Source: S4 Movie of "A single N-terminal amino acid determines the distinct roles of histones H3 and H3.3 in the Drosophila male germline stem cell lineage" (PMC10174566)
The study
The authors ask how histone H3 and the variant H3.3, and versions with residue 31 of the N-terminal tail swapped, behave in the male germline stem cells (GSCs) of the Drosophila testis, which divide to give one stem cell and one differentiating cell.

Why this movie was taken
It follows wild-type H3.3 in a live GSC in a dissected adult testis. nos-Gal4 drives a switchable transgene in early germ cells; a heat shock switches it from H3.3-EGFP (old histone, green) to H3.3-mCherry (new histone, red). H3.3 movies were acquired 12 to 25 h after heat shock. Panels, left to right: merge, old H3.3 (grey), new H3.3 (grey). Yellow asterisk: hub, the somatic niche. The dashed outlines are annotations that the caption does not explain. Spinning disc confocal, 63x, reconstructed from 10 optical sections 1 µm apart. Frames are 5 min apart; the printed clock, in minutes, runs from -40 to 10, with metaphase as zero. Scale bar 5 µm.

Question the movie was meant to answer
How are old and new H3.3 distributed in the GSC before, during and after metaphase?

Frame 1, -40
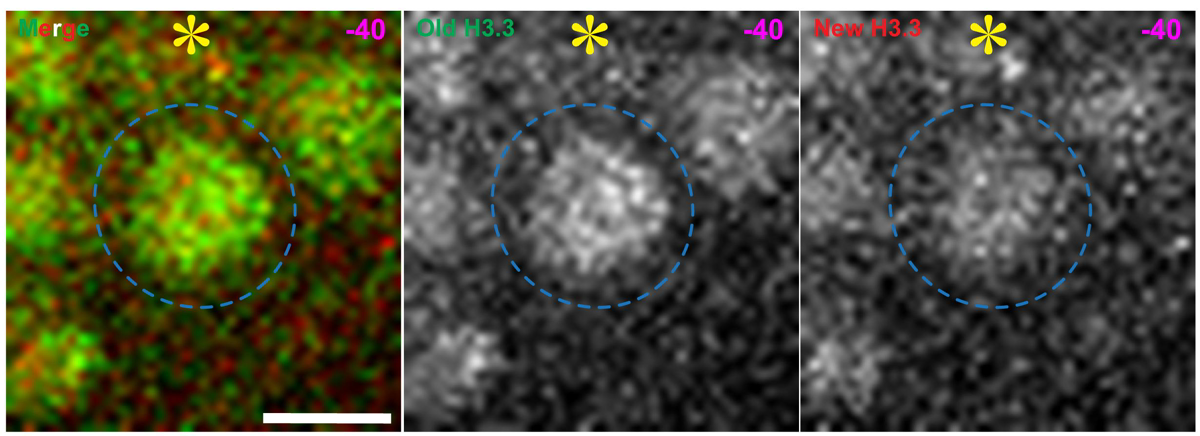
A male germline stem cell normally stays anchored to the hub, whose short-range signals help maintain stem-cell identity. It usually divides with its spindle perpendicular to the hub, so one daughter stays in the niche and the other is displaced and becomes a gonialblast. Chromatin is also shared out at this division. Canonical H3 is loaded mainly during replication, whereas H3.3 can be deposited throughout the cell cycle, notably at active genes. In earlier work on these cells, old H3 was preferentially kept by the stem cell, while H3.3 was inherited more evenly. The heat-shock switch separates H3.3 made before it (EGFP) from H3.3 made after it (mCherry), so the movie can test where each pool lies as chromosomes condense and separate.

Forty minutes before metaphase, the cell is still in interphase, probably G2, which occupies much of this cell's cycle. Old H3.3 fills a rounded nucleus about 5 µm across, with no resolved chromosomes, inside a dashed outline that probably approximates the cell border. New H3.3 occupies the same nucleus more faintly, so incorporation has probably begun, though different fluorophores prevent a direct comparison of amounts. The two pools broadly overlap, and the fine speckle is too noisy to reveal separate domains. Neighbouring nuclei also carry both, consistent with switching in other early germ cells.

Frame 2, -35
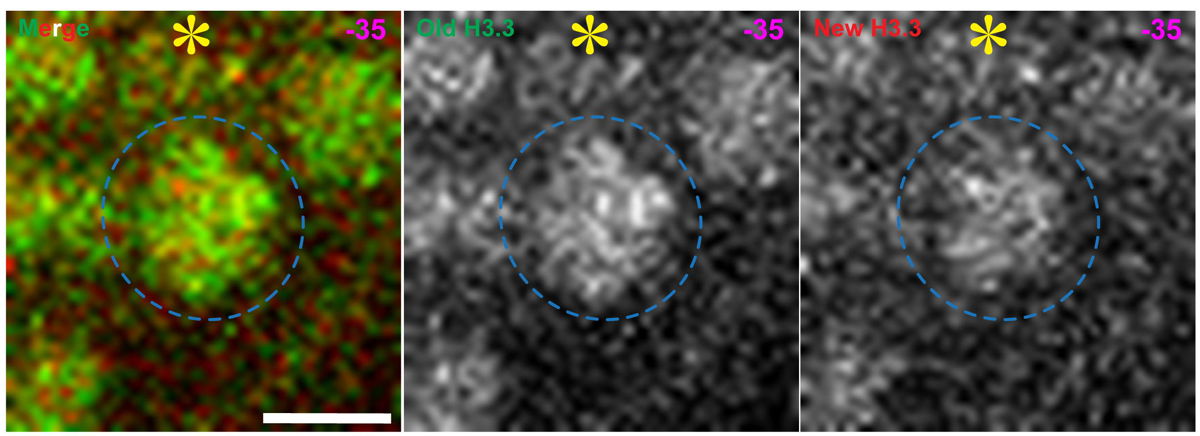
The stem cell is still in interphase, with its chromatin spread through a rounded nucleus and no condensed chromosomes resolved 35 minutes before metaphase. Old H3.3 looks a little coarser, with a few brighter clumps on one side, and new H3.3 also looks patchier. Early chromatin compaction could do this, but the differences are no larger than the speckle in a single noisy time point, so I would not call it the start of prophase unless the clumps persist and sharpen.

Both pools still occupy essentially the same nuclear volume, and their bright spots do not sort into stable old and new territories. That fits H3.3 exchange at many sites across the genome, although separation finer than this resolution would be missed. The small shift of the nucleus, along with its neighbours, is probably tissue drift rather than the cell leaving the hub.

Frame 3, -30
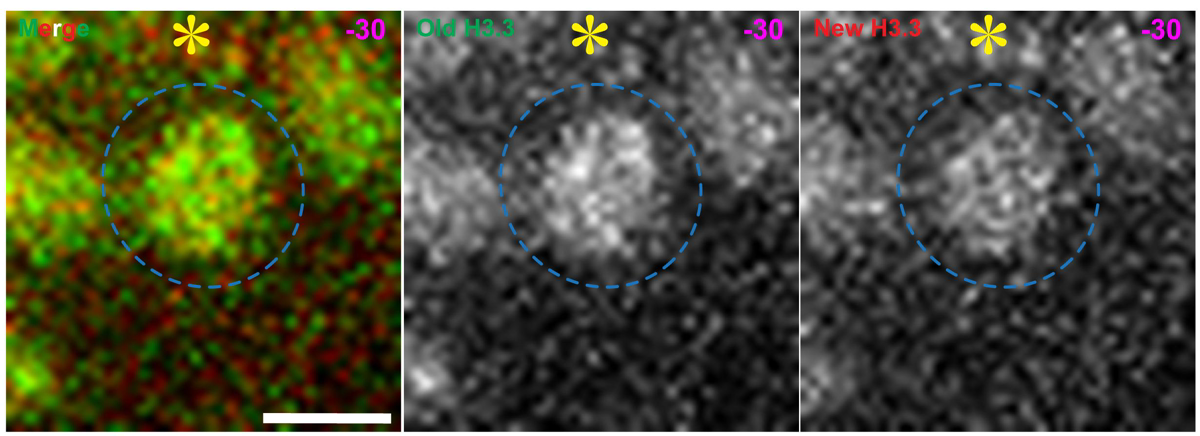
The stem cell still looks to be in interphase: 30 minutes before metaphase, no condensed chromosomes are resolved. The brighter old-H3.3 clumps of the last time point have not persisted in the same places, which favours noise over the start of prophase. The nucleus looks slightly smaller in old H3.3 (about 18 µm² in projection, from 19) but not in new H3.3, so the chromatin as a whole is not clearly drawing together. Neighbouring nuclei also look clearer, so a change in focus could explain the better definition.

Old and new H3.3 now fill almost the same outline, about 4.5 by 5.5 µm, with no hub-side or opposite-side bias. That is what one would expect if both are spread through the same interphase chromatin.

The nucleus lies about 1.3 µm nearer the hub marker. Neighbours shift by differing amounts, so this is probably uneven tissue movement; a fixed marker cannot show that the cell itself migrated.

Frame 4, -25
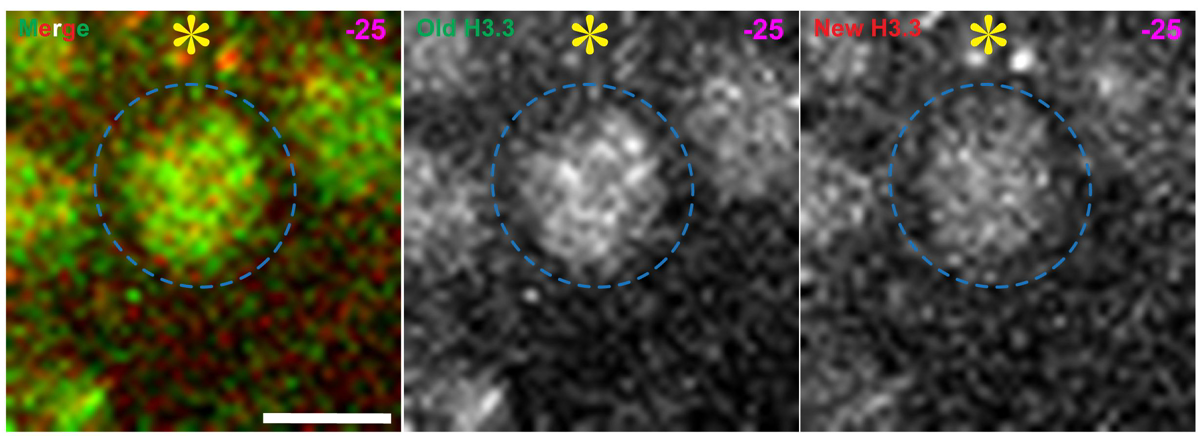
The stem cell still looks to be in interphase 25 minutes before metaphase, and its chromatin has not compacted. Old and new H3.3 both fill a rounded nucleus slightly broader than at the last time point, roughly 5 to 6 µm across. The slightly smaller old-H3.3 outline at -30 therefore probably reflected focus or noise rather than the start of condensation. Old H3.3 has a few brighter patches toward the hub-facing side, but they form no threads or chromosome arms, and similar patches have come and gone before.

New H3.3 spreads more evenly and more faintly through the same volume, with no clear territory of its own. This still fits both pools being interspersed along the genome.

The compact spots strong in the new-H3.3 channel beside the hub marker, outside this cell, have been there since -40 and are now at their brightest. They are too small to be a whole nucleus and are perhaps autofluorescent granules or debris, so I would not count them as germline histone.

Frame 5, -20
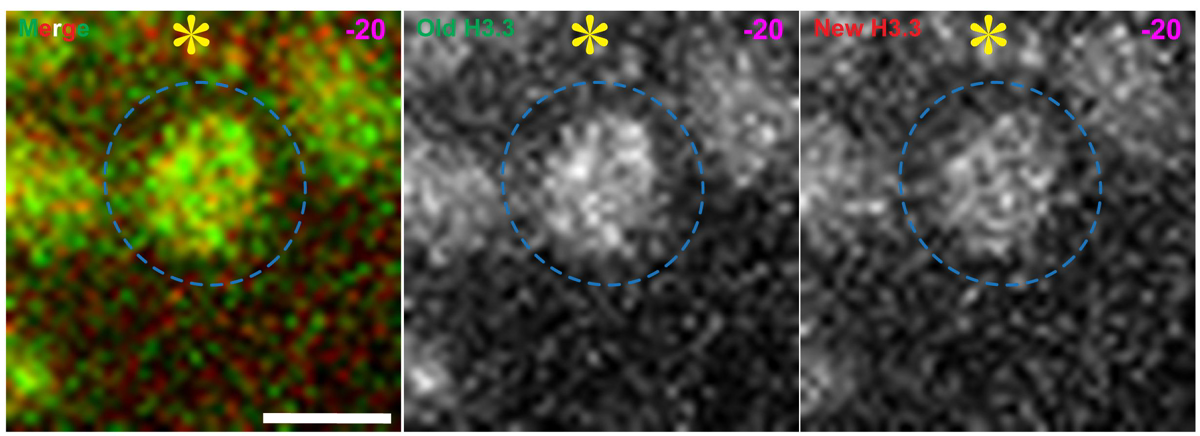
The stem cell's state at -20 cannot be judged independently, because this time point repeats the image shown at -30. The speckle inside the nucleus and in its neighbours matches in both histone channels, and even the background noise recurs, which living tissue would not do over ten minutes. One of the two labels must therefore carry the wrong image, and the movie does not say which. Its narrower nucleus, about 4.5 by 5.5 µm, is a single observation rather than a second episode of compaction, so it gives no evidence that the cell tightened, relaxed and tightened again, or that prophase has begun.

Whichever time it belongs to, the image shows interphase chromatin: old and new H3.3 fill the same rounded volume, with no threads or chromosome arms and no bias toward the hub. At least one five-minute step of this interphase stretch is therefore missing.

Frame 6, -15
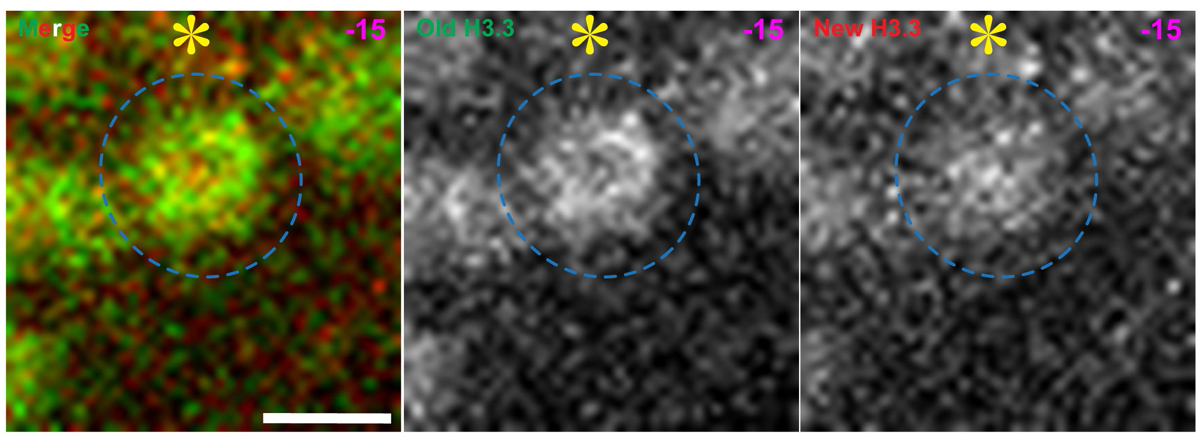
The stem cell has not clearly moved into prophase 15 minutes before metaphase. Its nucleus is about 5 to 5.5 µm across, a little smaller than at -25, but the border is diffuse and no chromosome threads are resolved. With -20 repeating an earlier image, -25 is the last time point that can safely be compared, and the difference is within what focus and noise have produced before. Condensation may simply be confined to the last minutes before metaphase, within the gaps of this 5-minute sampling.

Old H3.3 now forms a brighter arc along the nuclear side away from the nearest neighbouring germ cell, around a dimmer patch, while new H3.3 is relatively stronger near the centre. The dimmer patch could be the chromatin-poor nucleolus, but new H3.3 is not reduced there, which argues against it, and there is no nucleolar marker. The two pools still share most of the nucleus, and their fine speckle has matched poorly at every time point so far, so I would not read this as old and new H3.3 separating.

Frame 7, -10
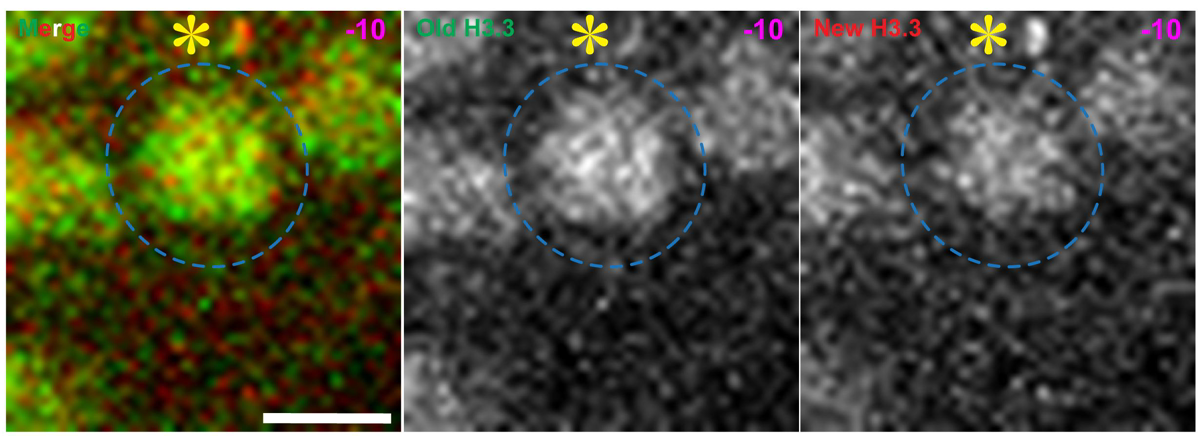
The stem cell shows no clear sign of prophase 10 minutes before metaphase. Both H3.3 pools are a little brighter than at -15 and the nuclear edge is sharper, but it was as sharp at -40. The nucleus remains about 5 µm across, the old-H3.3 speckle is no coarser than before, and no chromosome threads are resolved. Neighbouring nuclei have also gained new-H3.3 signal, so focus or exposure could explain much of this. If metaphase is only two time points away, most visible compaction must happen quickly, within the coming minutes.

The old-H3.3 arc and the dimmer patch it surrounded are gone. Nucleolar breakdown in prophase could remove such a patch, but its brief appearance makes noise the simpler reading and weakens the nucleolus guess further. New H3.3 again spreads through the same volume as old, with no hub-side bias, so both pools still appear interspersed as the cell approaches division.

The compact spot strong in new H3.3 remains beside the hub marker, still of unknown identity and outside this cell.

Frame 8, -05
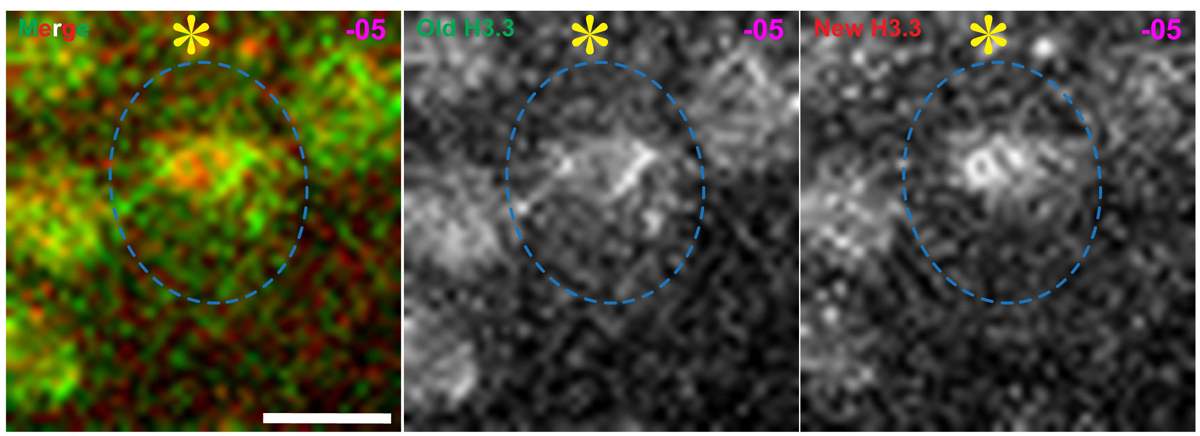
The stem cell has now entered mitosis, probably prometaphase. Within five minutes, chromatin that filled a nucleus about 5 µm wide has collapsed into an irregular mass, broad parallel to the hub but only about 2.4 µm deep. Neighbouring nuclei stay broad and diffuse, so focus alone does not explain it. This supports the earlier guess that visible compaction is fast and late.

The two pools respond differently. New H3.3 brightens as its chromatin compacts, but old H3.3 does not; instead old H3.3 rises in the surrounding cytoplasm by well over half, while new H3.3 there hardly changes. With the rounded nuclear border gone, this fits nuclear envelope breakdown releasing an unbound pool that is mostly old H3.3. The new-to-old ratio on chromatin jumps by about half while the ratio over the whole outlined cell stays the same, as redistribution rather than new synthesis would do.

New H3.3 is concentrated centrally, while old H3.3 also marks thin, bright segments to either side, probably chromosome arms. The pools may be unevenly distributed along chromosomes, but noise or movement between channel exposures could contribute. The offset is mainly sideways, so it does not predict unequal inheritance along the hub axis. The outline lengthens from about 8 to 9.7 µm along the hub axis, perhaps tracking cell elongation.

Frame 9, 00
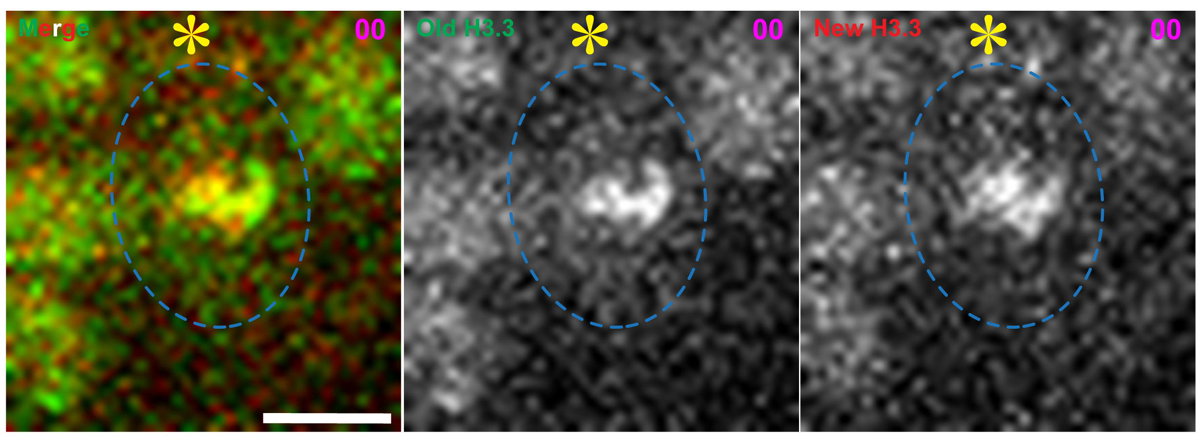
The stem cell has gathered its chromosomes into a metaphase plate. The broad, ragged mass of five minutes ago is now a denser bar about 3.5-4 µm long, lying about 1 µm farther from the hub, near the middle of the outlined cell. Spindle microtubules and kinetochore motors probably drove this congression. The thin old-H3.3 segments at the sides are gone, consistent with stray arms being drawn in. The bar runs roughly parallel to the hub, so the unlabelled spindle probably points toward and away from it, the orientation that would leave one daughter in the niche.

Old and new H3.3 now overlap through most of the plate, more than at -05, so part of that earlier offset was probably transient. Old H3.3 still dominates a curved end, while new H3.3 fringes both the hub-facing and opposite faces. Neither pool favours the hub side, so nothing here predicts unequal inheritance, though sister chromatids are not resolved.

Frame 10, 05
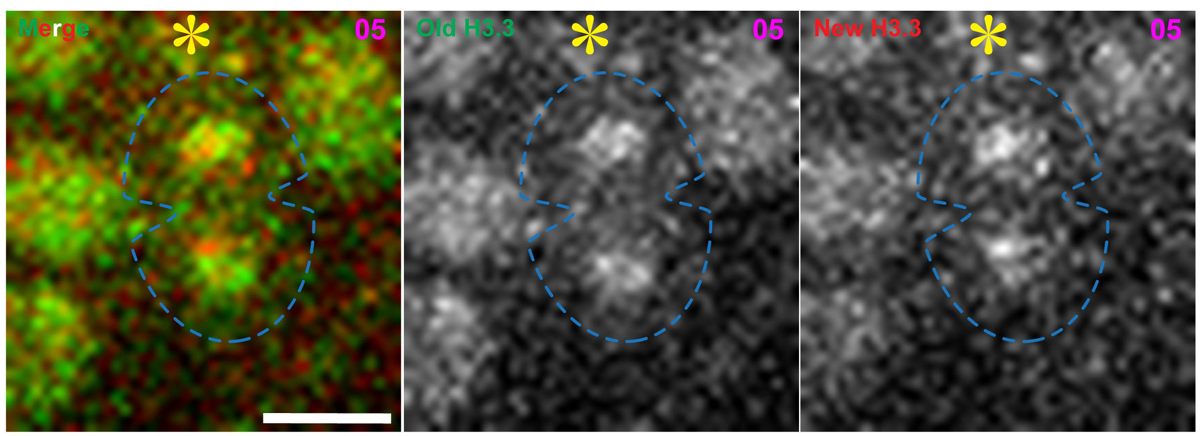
The stem cell has separated its sister chromatids and is in late anaphase or early telophase. In place of the single metaphase plate, two compact chromatin masses lie along the hub axis, about 5 µm apart in old H3.3 and 4 µm in new H3.3. This confirms the spindle orientation I inferred, placing one chromosome set on the niche side and the other in the future gonialblast. Spindle forces probably did most of this work, since the outline barely lengthened. The outline now pinches to about 3.6 µm between the masses, suggesting that an actomyosin ring is driving cytokinesis, though neither ring nor membrane is labelled.

Both sets carry old and new H3.3. The hub-side set is slightly brighter in old H3.3 (about 1.1-fold) and more so in new (about 1.35-fold), so old H3.3 is not preferentially held on the stem-cell side. Noise and depth could account for differences this small, which are consistent with largely even inheritance. Within the outer set by about 0.7 µm, and faintly in the hub-side set, new H3.3 lies nearer the midzone and old H3.3 nearer the pole. Trailing arms might carry more new histone, but movement between channel exposures could also contribute. Each set is dimmer than the plate, as expected when its chromatin is divided in two.

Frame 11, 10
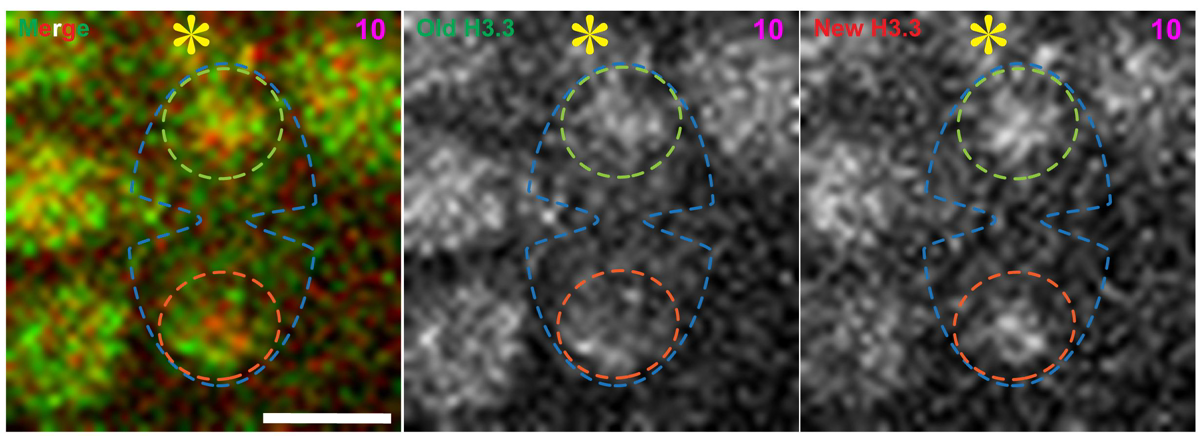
The two daughters are now in telophase, beginning to rebuild interphase nuclei. The hub-side chromatin has loosened into a dimmer, speckled territory about 3.5-4 µm across, probably as condensins release and a nuclear envelope re-forms. The outer chromatin has also dimmed but stays smaller, about 2.5-3 µm, and has not measurably spread. Neighbouring nuclei look much as before, so focus alone is unlikely. The sets have moved from about 4-5 to 8-9 µm apart while the outlined cell lengthened by about 2 µm, so elongation, probably driven by the spindle, now contributes. The outlined neck has narrowed from roughly 3.6 to less than 2 µm. Cytokinesis is advancing but unfinished; in these stem cells a secondary F-actin ring is known to pause it before abscission (PMC11190578).

The hub-side nucleus, presumably the renewed stem cell, and the outer one, presumably the gonialblast, both carry old and new H3.3. The outer nucleus is dimmer in both channels, by roughly 1.4-fold in old and 1.7-fold in new, so depth could explain much of the difference. The midzone-to-pole offset seen at 05 is still suggested: new H3.3 lies about 0.4-0.5 µm nearer the midzone in both nuclei. Because the two nuclei are offset in opposite directions, a simple shift between channels cannot explain it, but it depends on the dimmest signal and separation between exposures could contribute. The movie gives no sign that old H3.3 alone is kept by the stem cell, and this still fits largely even inheritance without excluding a modest bias.

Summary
A germline stem cell beside the hub divides so that one daughter stays in the niche and the other is displaced. From -40 to -10, old H3.3 (made before the heat shock) and new H3.3 filled the same rounded nucleus, about 5 µm wide, as expected if both are incorporated across the genome. The images at -30 and -20 are the same, so they count as one observation, and nothing in this stretch shows condensation. Between -10 and -05 the chromatin collapsed into an irregular mass, probably prometaphase, while old H3.3 rose in the cytoplasm, consistent with nuclear envelope breakdown releasing an unbound pool. By 00 the chromosomes formed a metaphase plate roughly parallel to the hub. Sister chromatids had separated along the hub axis by 05, into sets 4-5 µm apart. By 10 they were about 8-9 µm apart and in telophase, with the hub-side chromatin visibly loosening, while the outlined cell narrowed between them to less than 2 µm. Spindle forces and an actomyosin ring probably drove this, but neither is labelled. Cytokinesis was unfinished. Both daughter nuclei carried both histone pools, so the chromatin-borne H3.3 was shared between the niche-side cell and the presumptive gonialblast.

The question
The movie answers this partly. Before metaphase (-40 to -10), old and new H3.3 share the nucleus without stable territories. At -05 and 00 they overlap through most of the condensed chromatin, with local mismatches but no consistent bias toward the hub. After metaphase, both sets contain both pools. The hub-side set is brighter in both: about 1.1-fold (old) and 1.35-fold (new) at 05, and about 1.4- and 1.7-fold at 10. A shared direction points to depth or focus, and old H3.3 is not selectively kept on the hub side. This fits largely even inheritance, as reported before for H3.3. One noisy projected cell cannot exclude a modest bias: the same crude ratio in the companion movie of canonical H3 gives a similar old-to-new imbalance, so it does not separate the two histones.

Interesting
1. On chromatin, the new-to-old H3.3 ratio jumps by about half between -10 and -05, while over the whole cell it stays the same and old H3.3 rises in the cytoplasm. The nucleus may have held a sizeable unbound old pool, which would make interphase signal a poor guide to inherited histone. Confidence is moderate; the S31A mutant movie shows a similar cytoplasmic rise. Swap the tags, wash out unbound histone before fixing, and measure mobility by FRAP.

2. Visible condensation is late: a diffuse nucleus at -10 becomes a plate by 00. A brief prophase could limit the time available for chromatin reorganisation. Confidence is moderate for this cell; noise could hide early threads. Image at 30-second intervals with tubulin and nuclear envelope markers, and test condensin knockdown.

3. In both separated sets, new H3.3 lies nearer the midzone and old H3.3 nearer the pole at 05 and again at 10, and old H3.3 dominates a curved end of the plate at 00. Chromosome arms may turn over H3.3 faster than pericentromeric heterochromatin, which leads toward the pole. Confidence is low, since movement between channel exposures and noise could mimic this. Use simultaneous two-camera imaging, then super-resolution of fixed anaphases with centromere markers.

